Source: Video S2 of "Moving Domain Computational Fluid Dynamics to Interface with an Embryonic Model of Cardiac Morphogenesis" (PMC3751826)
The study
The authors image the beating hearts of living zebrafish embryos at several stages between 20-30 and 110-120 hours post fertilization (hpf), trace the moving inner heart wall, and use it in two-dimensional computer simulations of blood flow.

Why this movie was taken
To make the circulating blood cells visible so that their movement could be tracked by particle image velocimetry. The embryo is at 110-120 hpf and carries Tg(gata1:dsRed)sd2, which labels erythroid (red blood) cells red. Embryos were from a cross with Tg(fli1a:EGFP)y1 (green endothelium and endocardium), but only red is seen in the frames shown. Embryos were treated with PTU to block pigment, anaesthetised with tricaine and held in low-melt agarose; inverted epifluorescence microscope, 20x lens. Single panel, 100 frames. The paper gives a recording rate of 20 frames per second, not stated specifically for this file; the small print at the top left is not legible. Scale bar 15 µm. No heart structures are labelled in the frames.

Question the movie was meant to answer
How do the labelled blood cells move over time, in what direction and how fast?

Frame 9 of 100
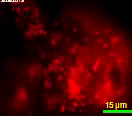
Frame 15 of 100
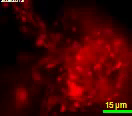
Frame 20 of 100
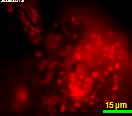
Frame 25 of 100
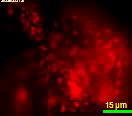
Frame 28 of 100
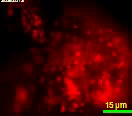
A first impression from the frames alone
One bright speck stays at the same chamber margin through all six beats. Seen: a single speck stands almost alone at nearly the same place in the pre-transfer frames of every cycle (6, 23, 40, 57, 74, 91), while the haze around it clears. A similar speck lies about 2-3 µm away by the bar at other phases (for example 32, 34, 46, 66, 85, 97) and then returns. Freely flowing cells should be replaced every beat. Inference: it is probably one cell or labelled object held by the wall, such as an adherent or crevice-trapped erythroid cell. It could also be labelled tissue, or a site where a new cell stops each beat. It marks a second retention site, separate from the large bright mass. It also gives a single-object wall landmark that flow tracking would count as blood.

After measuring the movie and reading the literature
One red speck rides the beating heart wall
In one zebrafish embryo, one red-labelled spot in the beating heart is not swept away with the blood but follows the same small loop in six of six beats, as a cell stuck to the moving wall would; resident cells of that kind were described in zebrafish hearts in 2024.

Blood in a heart should be exchanged at every beat. In this movie of one 110-120 hpf zebrafish embryo with red-labelled erythroid cells, one speck is not. The limits come first: without the green channel, a lineage marker or a second embryo, neither wall contact nor cell type could be tested.

The first reader saw a lone speck at the same place before each transfer of blood. In six of six named frames it lies at x=73, y=55-56, within 1 px, far more repeatable than random frames would give. The 'similar speck' seen at other times is the same one. A track made without knowledge of the beat follows it through 99 of 99 frames, round a loop about 7 px across, once every 17 frames, repeating to 0.5 px. Twenty tracker settings agree, and only one frame has a rival peak of equal strength. Eighteen of nineteen control positions repeated poorly; the exception was a dimmer, nearly fixed speck. This meets the first reader's refutation test: no departure and no replacement was found.

Results against this reading: the speck dims during the transfer frames of every beat (lowest values 32-45), so identity there rests on continuity. It is slightly dimmer in the last beat, beat means varying by 6%. Two earlier trackers failed. Dim fixed red specks lie nearby, so labelled or autofluorescent tissue remains possible.

Seen, then: one object is held and carried with the beat. Inferred: it is on the wall. Untested: what holds it and which cell it is. It does not move rigidly with the large bright mass (sideways correlation 0.07 at zero lag, 0.87 with a four-frame shift), so a separate site is supported, but not a separate cause.

The source paper uses the movie only to measure inflow. Its Fig. 1e looks like a mirrored frame with an unmarked speck between the atrium and ventricle labels; Figs 3, 6 and 8 show velocity curves, green endocardium and simulations without held cells. The other movie is green only.

An ordinary explanation exists. PMC11366026 reported in 2024 that round blood-lineage cells, many gata1:DsRed-positive, are stably attached to the endocardium of beating hearts. This speck is most simply one such cell, or a trapped red cell, recorded earlier. Only a valve position would be new, since that paper reports none there, and this movie cannot show it. Flow tracking could count this motion as blood (inference).

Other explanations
(1) A new flowing cell stops there each beat, about 0.03. For: similar cells flow past; the speck dims in transfer frames of 6 of 6 beats. Against: track never broken, competitor in 1 of 99 frames, beat means within 6%.
(2) Labelled or autofluorescent tissue in or on the wall, about 0.3. For: dim fixed red specks recur at (73,18), (55,24), (57,37), (66,47), one of them also beat-locked. Against: this one is compact and as bright as the brighter circulating cells. Not excluded.
(3) Two specks alternating, about 0.04. For: the peak looks elongated or double at some phases, and frame 29 has an equal neighbour. Against: intermediate positions are filled in every beat.
(4) Compression or repeated frames, under 0.01. For: visible blocks. Against: surrounding cells differ between beats while the speck moves.
(5) Part of the bright mass, about 0.05. For: vertical motions correlate at 0.75, and sideways motions at 0.87 with a 4-frame shift. Against: separate by more than 10 px; sideways correlation at zero lag is 0.07, so not one rigid piece.

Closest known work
Nearest, opened: PMC11366026 (2024; text passages; figures and movies not viewed). Same: hematopoietic cells, many gata1:DsRed+, stably attached to the endocardium of beating zebrafish hearts from 74 hpf and at 120 hpf (about 40 cd41:GFP-low cells per heart), not part of circulating blood. Different: there lineage and wall contact were shown, most cells sat on the ventricular outer curvature and none on the valve; here there is one spot, no second marker, uncertain chamber margin. Left as new: only that an unremarked likely example sits in this 2013 movie, with its beat-locked path measured.
PMC3751826 (source, opened): uses red cells as flow tracers.
PMC3790852 (keyword search only): no match for stuck, stationary or adherent cells.
PMC5946799, PMC8284633 (abstracts only; not opened): blood cells as flow tracers.

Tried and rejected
A greedy nearest-peak tracker lost the speck in the fast phase of several beats. A whole-heart dynamic-programming track was captured by the scale-bar text; a local window with equal controls replaced it and was then tested over 20 settings. Absolute distances not relied on: the bar is 29 px for 15 µm, making the field about 68 µm wide, implausibly small for this heart (inference). 17 frames per beat at the stated 20 per second gives 71 beats per minute against 149±20 in Table 1, so the rate may not apply to this file. Video S1 gave no usable beat period.

